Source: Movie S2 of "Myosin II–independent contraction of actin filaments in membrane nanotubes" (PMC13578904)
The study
The authors pull thin membrane tubes (tethers, or nanotubes) out of the axons of cultured chick dorsal root ganglion neurons, using optically trapped beads or glass microneedles, and study actin and mechanical force within these tubes.

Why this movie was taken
It looks at actin in a very long tether, more than 50 µm, pulled with a microneedle, for comparison with shorter ones (about 10 µm in the force experiments). Single greyscale fluorescence panel; brightness reports labelled actin. The paper uses Lifeact-mCherry or actin-GFP; which one is used here is not stated. The needle tip is coated with the dye FM4-64, is only faintly visible, and is marked by the arrow labelled "micro needle". The tether runs between the needle and the cell, which is on the right. No drug treatment is mentioned. Microneedle tethers were imaged by confocal microscopy. 412 frames; the printed clock runs from 00:00:00 to 00:05:41 (read as h:min:s), about 0.8 s per frame. Scale bar 10 µm.

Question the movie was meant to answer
How is actin distributed along a very long tether, and does its extent or shape change over time?

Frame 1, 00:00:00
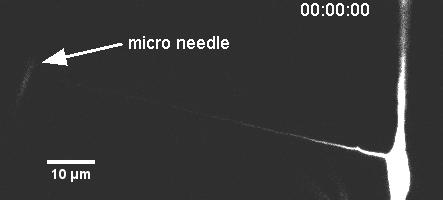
A chick sensory axon is being held by a membrane tube that a microneedle has drawn out of its side. Normally the axon's plasma membrane is attached to a cortex of actin filaments and spectrin, which surrounds a core of microtubules and neurofilaments. In other cells, a pulled tether often begins as nearly bare membrane, held narrow by membrane tension and bending stiffness; actin may then enter from the cell, by polymerization, by flow or by diffusion of monomers. Myosin or filament turnover could then let the tube generate force. This movie asks how far actin reaches along a very long tube, and whether that reach changes.

The tether already contains actin, in a steep gradient from the axon. It spans roughly 75 µm to the needle. Its first 6 µm or so is thick and as bright as the saturated axon, ending at a small kink; beyond this the signal thins and dims over the next 10–15 µm, then continues as a faint thread almost to the needle. The thick base is probably a cytoplasm-filled, actin-rich protrusion, and the kink may mark a change in its internal structure. The faint distal signal could be sparse filaments or only soluble labelled protein, since the tube's width is below optical resolution.

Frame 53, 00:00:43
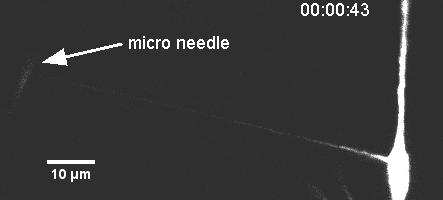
Actin-rich features travel along the tether toward the axon, while actin's overall reach does not advance toward the needle. A small dense patch about 31 µm from the axon moves in by 3–4 µm during the first 22 s, at about 0.15–0.2 µm/s. A second patch follows from about 34 µm, and another moves inward between 17 and 11 µm. In the base, the kink flattens but continues inward as a low bump, from about 6 to 3.5 µm by 25 s. By about 36 s base and distal tube form one straight line.

These speeds fit retrograde actin flow; beads coupled to actin in pulled tethers of other cells move toward the cell at 0.15 ± 0.13 µm/s (PMC8960877). So the kink was probably a bend carried inward, rather than a lasting internal boundary, although tension may have helped flatten it. The moving distal patches suggest that some actin there is assembled, or bound to something transported, rather than all being free label.

The steep gradient from the axon persists. The base dims at 19–26 s, recovers by 29 s and dims again at 43 s, so actin loss is not established.

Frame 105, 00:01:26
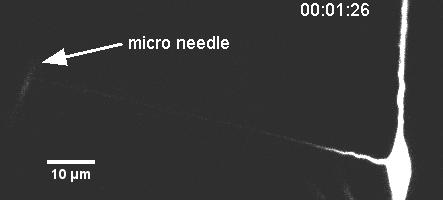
The actin-rich base of the tether bends again and then becomes brighter and thicker, while the distal tube stays straight and faint. After dimming and blurring at 50 s, probably from movement or focus, the base is bright from about 64 s and stays so to 86 s. Its bright stretch now reaches about 11–13 µm from the axon. Actin could be polymerizing or flowing in from the axon, but returning focus may account for part of the gain.

The bends form a train moving toward the axon. The first lies about 5–6 µm out at 50 s and 2.5–3 µm by about 70 s; others follow from farther out, at 0.1–0.2 µm/s. That matches the inward speed seen earlier in the base and distal patches, and fits an actin shaft carried by retrograde flow. In filopodia, actin shafts can buckle or coil under membrane compression or accumulated twist; something similar may create the bends here, since general slack should also bend the distal tube.

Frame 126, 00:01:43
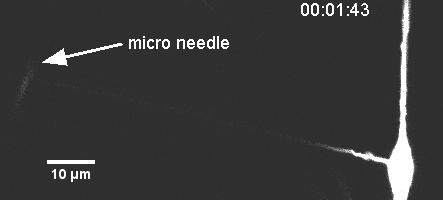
Bends in the tether's actin-rich base keep moving toward the axon, and the leading one thickens into a compact knot about 4 µm away. It travels in at roughly 0.1 µm/s, while a second bend follows about 7–8 µm from the axon. Across the base the bends move at about 0.2 µm/s in this interval. The segment between the knot and the axon becomes nearly straight.

The repeated inward movement fits retrograde transport of an actin shaft, probably with local buckling or coiling. In filopodia, twisting of the actin shaft can produce similar coils that shorten it and pull on the tip (PMC8960877). Whether this knot pulls is unknown, but the straight distal tube argues against general slack. A local swelling or actin accumulation could look the same.

The bright actin now reaches only about 8 µm, down from 11–13 µm, so the earlier extension was not sustained. Distal blurring suggests part of this loss is defocus, so depolymerization is not established.

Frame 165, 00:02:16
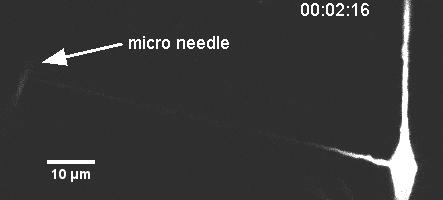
The actin-rich base of the tether folds more tightly, then straightens again. The bend behind the knot moves in and crowds against it, leaving a sharp zigzag by 119–125 s; this opens by 131 s, and only a slight bump remains at 136 s. The knot opening out favours a folded actin shaft over a swelling.

Inward transport continues through the folding. The dense part of the knot creeps toward the axon at about 0.08 µm/s, while bends farther out arrive at 0.1–0.2 µm/s. A bend therefore seems to stay 4–5 µm away only because new ones replace those moving on. If the shaft follows the bends, its outer part is catching up with its slower root, which would compress and fold it.

As it unfolds, the axon at the junction shifts about 0.5 µm away from the needle. Either rising tension pulls the shaft straight, or an actomyosin pull relaxes and the axon recoils; the movie cannot separate these. Bright actin shrinks to about 5–7 µm from the axon, then recovers to 9–10 µm. Unfolding and sharper focus could explain much of this, so new polymerization is not established.

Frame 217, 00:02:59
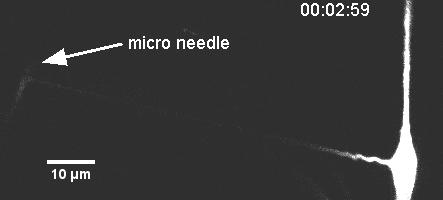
The actin-rich base of the tether goes through another cycle, straightening almost completely and then bending again. The last bump, about 4 µm from the axon, flattens by 150 s. The outer base is broad and blurred at 157–165 s, with an oblique bright segment inside it that shifts inward. This could be a coil or fast sideways or out-of-plane motion, so its lower brightness does not show actin loss. By 171 s two sharp bends lie roughly 4 and 9 µm from the axon. By 179 s the outer one has moved in by roughly 1.5 µm, more than the inner one, so the shaft between them shortens.

Bends and dense patches again move inward at 0.1–0.2 µm/s, faster in the outer than the inner base. That speed difference would compress the shaft, so the cycles may come from retrograde flow meeting a slower root, with twist as an alternative. The axon's far edge lies about 0.4 µm nearer the needle while the base is straight, then returns; this opposes the earlier unfolding shift, so axon recoil is not a consistent partner of straightening. Bright actin still ends within about 11 µm of the axon.

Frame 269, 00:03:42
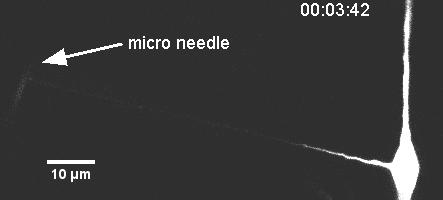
The tether's actin-rich base compacts briefly, then opens into a thinner, nearly straight shaft. By 186 s its saturated part has shortened to about 6–7 µm and the bends have drawn close to the axon. It stays short at 193 s, then reaches roughly 9–10 µm at 200 s and 12 µm at 205–208 s as the hazy segment beyond it sharpens into a narrow line. This gain, about 0.4 µm/s, is faster than filopodial actin usually grows. Meanwhile dense patches inside the shaft keep moving toward the axon at about 0.1 µm/s, one from roughly 7 to 4.5 µm, so the shaft is not sliding outward. Unfolding and less sideways or out-of-plane motion explain the gain better than polymerization.

The axon's far edge shifts about 0.5 µm away from the needle, as in the unfolding near 131–136 s. Axon movement could therefore be tightening the shaft, though the straightening near 150 s did not show this.

Shallow bends reappear about 4 µm from the axon by 214–222 s, so straightening is again temporary. A thin actin-containing shaft now extends to about 19 µm, close to the reach of the initial gradient; the tube beyond remains faint.

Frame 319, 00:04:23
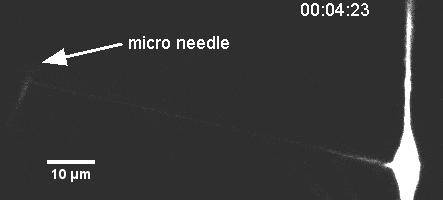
The actin-rich base of the tether buckles again and then repeatedly leaves sharp view, until only a short stub next to the axon stays bright. One bend can be followed inward without interruption: about 8.5 µm from the axon at 223 s, 7.5 µm at 231 s, 6 µm at 236 s and 5 µm at 240 s. That is about 0.2 µm/s, at the fast end of the earlier inward movement, so transport of the shaft, perhaps helped by folding, explains it.

The edge of the sharp stub also retreats toward the axon, from about 6 µm to 2 µm between 233 and 243 s, as the shaft beyond it turns into a broad haze. A sharp bright line about 10 µm long is back at 249 s, and haze again at 257–263 s. Regrowing 10 µm in 6 s is implausible for polymerization. The axon stays sharp throughout, so a whole-field focus change is unlikely; the shaft itself is probably swinging, coiling or leaving the focal plane. At 249 s it steps sideways and partly overlaps itself about 3 µm from the axon, as a fold or coil would. The dim ending therefore does not establish actin loss, and the distal tube remains faint.

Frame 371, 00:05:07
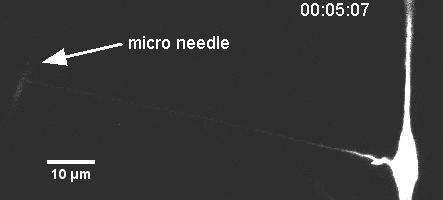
A small dense patch travels down the thin part of the tether toward the axon while the actin-rich base returns to view, straightens and collapses into its tightest fold so far. The patch moves from about 31 µm to 23–24 µm from the axon between 265 and 307 s, near 0.17 µm/s, like the inward-moving patches of the first 40 s. Rearward transport therefore also acts far beyond the thick base.

By 271 s a sharp, bright shaft about 10 µm long has replaced the haze, supporting the view that the earlier dimming was not actin loss. It is nearly straight at 278 s, with a thinner thread to about 20 µm. By 292 s a bright segment is offset from a stub beside the axon, and by 299 s its inner end sits about 1–1.5 µm closer to the axon, again at about 0.2 µm/s. By 307 s a short arm overlaps the shaft, ending about 4 µm from the axon. This resembles a hairpin or coil, as if arriving shaft piles up at a root that does not take it in, though a side protrusion is possible.

The axon shifts about 0.5 µm toward the needle as the shaft folds. The shaft may be pulling the axon, or axon movement may be slackening it. The distal tube stays straight, favouring local buckling.

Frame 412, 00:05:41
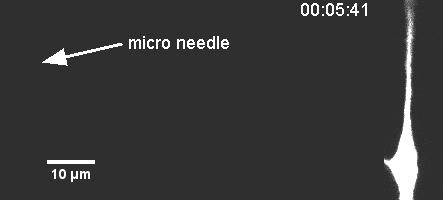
The tether's actin-rich base unfolds once more, but its actin still does not advance toward the needle. The overlapping arm is still present at 312 s; by 318 s the shaft is nearly straight and bright to about 10–11 µm, with a small bulge left at its root. The axon hardly shifts, so unfolding probably depends mainly on forces within the shaft. The distal dense patch continues toward the axon, reaching about 21–22 µm by 318 s.

By 323 s only the first 4–5 µm stays bright. A straight, tapering shaft is back at 329 s, a step appears in its outer part at 333 s, and by 335 s it is a dim, wavy haze. By 339 s the shaft is sharp and bright again, so this dimming too probably reflects swinging, coiling or defocus rather than disassembly. A bright spot appears on the tube near the needle after about 334 s; it could be actin or dye-labelled membrane.

At 341 s tether and needle vanish together left of a perfectly straight edge through the bright base, which looks like a recording or file fault, so rupture cannot be inferred. Through 340 s, actin stayed concentrated near the axon: the shaft's shape changed repeatedly and its features moved inward, with no sustained extension.

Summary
A microneedle holds a membrane tube of roughly 75 µm drawn from a sensory axon. Labelled actin fills the tube's base, thins over the next 10–15 µm and continues as a faint thread toward the needle. Throughout the movie, bends and dense patches travel along this actin toward the axon at about 0.1–0.2 µm/s, slower near the root than farther out; patches about 30 µm away move in too (0–22 s and 265–318 s). This fits retrograde actin flow, measured at 0.15 ± 0.13 µm/s in pulled tethers of other cells (PMC8960877). The base also folds and straightens repeatedly while the distal tube stays straight: a knot by 103 s, a zigzag by 125 s, a tight fold at 307 s, and straight phases near 36, 150, 208, 278 and 318 s. Compression of arriving shaft against a slower root, or twisting, perhaps driven by myosin, is my best guess. Dimmings, including those at 50, 243, 257–263 and 335 s, reverse within seconds, so they probably reflect motion or defocus rather than disassembly.

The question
Largely answered for distribution, partly for extent. Actin is concentrated near the axon: the bright part usually ends within 6–13 µm and a thinner shaft reaches about 15–20 µm, leaving most of the tube very faint (0:00, 1:26, 2:59). In the paper's Movie S1, a tether of about 22 µm carries actin along most of its length, at times to the needle. Apparent reach here fluctuates but shows no sustained advance through 340 s, although features inside the shaft keep moving inward. The faint signal 25–60 µm out falls to about half by 1:48–3:11 and then largely recovers; focus could explain this. Shape clearly changes, from bent (1:26, 2:59) to straight (about 318 s). Saturation, focus changes and the lack of a membrane or volume marker prevent measurement of filament density; moving patches suggest some distal actin is assembled or bound, but much could be soluble label. The frame at 5:41 is cut off and uninformative.

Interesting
First, inward transport continues without net shortening of the actin gradient, so actin must be replaced or the apparent reach set by something other than the moving features. Photobleaching or speckle imaging along the tube, with formin or myosin inhibition, would test it. Confidence in the inward motion is high.

Second, bending is confined to the actin-rich base, and bends move faster outside than near the root, as if the shaft is compressed inside a membrane that stays taut. I am moderately confident of the localization but not of the mechanism. Fast volumetric imaging of actin and membrane, with force recording, would test it.

Third, the axon's far edge at the junction lies roughly 2 µm farther from the needle at 4:23 than at the start, and slightly less at the end, while the needle hardly moves along the tether. The tether has probably lengthened, from axon movement or from the culture drifting relative to the needle; faint processes beside the axon may shift the same way. Substrate fiducials and needle-deflection measurements would separate these.

